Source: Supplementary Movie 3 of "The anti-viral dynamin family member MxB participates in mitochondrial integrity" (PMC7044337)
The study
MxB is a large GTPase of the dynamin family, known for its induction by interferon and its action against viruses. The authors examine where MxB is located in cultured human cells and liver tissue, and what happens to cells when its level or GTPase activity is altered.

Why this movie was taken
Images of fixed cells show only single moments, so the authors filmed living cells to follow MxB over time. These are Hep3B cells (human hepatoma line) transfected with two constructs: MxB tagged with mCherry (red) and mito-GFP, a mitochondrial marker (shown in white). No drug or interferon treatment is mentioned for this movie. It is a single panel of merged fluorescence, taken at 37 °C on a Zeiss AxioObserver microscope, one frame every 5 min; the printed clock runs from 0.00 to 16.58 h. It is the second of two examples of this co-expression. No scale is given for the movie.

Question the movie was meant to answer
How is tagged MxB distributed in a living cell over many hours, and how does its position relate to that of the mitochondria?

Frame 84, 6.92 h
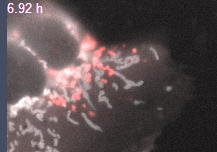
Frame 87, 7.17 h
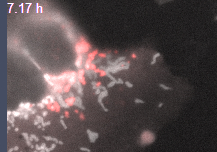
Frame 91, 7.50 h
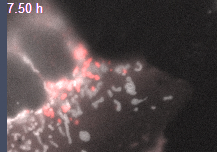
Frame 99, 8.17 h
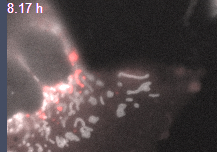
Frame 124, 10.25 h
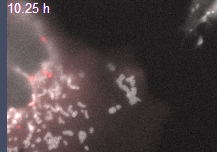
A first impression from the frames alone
MxB bodies seem to dissolve first on the side facing the body-free fusion partner. Seen: the flank and three-lobed clusters nearest the former puncta-free cell are reduced to remnants by 8.17 h. The hooked chain on the far side still stands then, and the large body beside the far side of the nucleus lasts past 9 h. Shrinkage starts about 1.5 h after cytoplasmic exchange begins, and diffuse mCherry rises meanwhile. Inference: the partner, which held abundant soluble MxB without bodies, may supply something that raises MxB solubility or lack something the bodies need, acting as a front across shared cytoplasm. Caveats: the order also partly follows body size, central bodies lie in glare, and bodies in the companion movies dissolved without visible fusion.

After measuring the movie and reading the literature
Protein bodies do not dissolve fusion-side first
After two liver-tumour cells appear to merge, the MxB bodies in one of them dissolve over about three hours, but measuring 30 of them gives no sign that those nearest the partner cell go first, and bodies also dissolve in two filmed cells that show no merger.

A punctate MxB-mCherry cell appears to fuse with a neighbour that holds soluble MxB and no bodies. The first reader proposed that bodies then dissolve from the fusion side, as if the partner sent in a solubilising front. There is one such event in three movies, so cause cannot be tested here.

The exchange itself is well supported. Between 5.4 and 6.1 h diffuse mCherry falls in the partner from 18.7 to 13.6 and rises in the near part of the punctate cell from 3.3 to 9.3, then stays nearly level for about half an hour. The boundary between the cells disappears. Bodies shrink over about three hours while diffuse mCherry rises again, which speaks for release rather than bleaching.

The order the reader names is selective. The three-lobed cluster and flank do fade before the large body by the nucleus, but the flank retains 50% of its area at 8.17 h when the far-side chain retains 39%. The five farthest small bodies are half-gone by frames 82-94, while the two nearest flank bodies reach half at 93 and 101. Across 30 bodies, half-loss correlates with fusion distance at -0.25 to -0.37, opposite in sign to the claim, and five ways of drawing the fusion line give no significant effect. Against my reading, once size and nuclear distance are removed the correlation turns positive, +0.17 to +0.23, though not significant; a weak effect cannot be excluded.

What does set the order is less clear than I first thought. In this cell, bodies near the nucleus and larger bodies last longer (rho about -0.6 and 0.5). Movie 1 agrees for size and partly for nuclear closeness, but Movie 2 shows neither. Low-saturation bodies alone are too few to decide, and clipping near the nucleus may exaggerate the effect. I claim no general rule.

Both companion cells, with no fusion seen, lose their bodies: one faster and one slower. The source paper reports this dissolution, and its Fig. 2c shows this cell; it does not mention fusion or order in the passages and figures read. Related MxA condensates also disperse reversibly, and stress granules coalesce near the nucleus before dispersing.

Verdict: dissolution is real and already published. A fusion-side front is not supported. That fusion influenced timing cell-wide is untested and cannot be excluded, because one distal body starts to shrink around the exchange. Interest is low.

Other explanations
(a) Solubilising front from the partner: about 5%. For: three-lobed cluster and flank go before the big body; non-significant partial correlations of +0.17 to +0.23. Against: farthest bodies go early, nearest flank bodies are not first, raw correlation has the wrong sign, soluble exchange is complete early.
(b) Fusion sets WHEN bodies dissolve, with no spatial order: about 15%. For: the distal body starts shrinking near the time of exchange. Against: 2 of 2 unfused cells dissolve theirs anyway, one faster and one slower; simple dilution of soluble MxB is disfavoured because the recipient's soluble signal rises. n = 1, cannot be tested here.
(c) Size and nuclear closeness set the order: holds in this cell and partly in Movie 1, absent in Movie 2. About 50% for this cell, not general.
(d) Clipping, glare and coalescence make central bodies look long-lived: about 35% as a substantial part of the nuclear effect. For: low-saturation bodies show no significant nuclear effect (rho -0.42, p 0.17, n = 12). Against: the big body is little clipped by frame 96 (0.2) and still lasts.
(e) Bleaching: rejected, diffuse mCherry rises as bodies shrink.

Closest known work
PMC7044337 (source, opened, the nearest): same cell; dissolution reported, fusion and order not. What is left as new is only the unreported fusion and a negative result on order.
PMC9655878 (opened, matched passages): human MxA condensates, including earlier work in Hep3B, disassemble and reassemble reversibly. Differs: MxA, osmotic trigger, minutes not hours, no fusion or spatial order in passages read.
PMC3216988 (opened, matched passages): small stress granules coalesce near the nucleus, then disperse. Similar inward coalescence before dispersal; different protein, drug-driven.
No paper on fusion-driven dissolution of Mx bodies was found in the searches.

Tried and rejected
My first reading, that outlying and small bodies go first and perinuclear ones last in all three cells, was withdrawn: it came from viewing frames and a zone count in Movie 2, and that zone count falls in both zones alike after frame 83; the per-body test in Movie 2 was null. In that test many of Movie 2's bodies were lost within a few frames, probably from movement and merging, so the null is weak. Movie 1's test has 2-5 bodies still present at its last frame and hand-drawn nuclei.
Peak tracking of 40 bodies failed because tracks jumped to neighbours; replaced by label propagation checked by overlay. Flux half-loss is depressed by clipping, so area was used. Nuclear GFP as fusion evidence was noisy. Flank trace after about frame 102 was discarded.

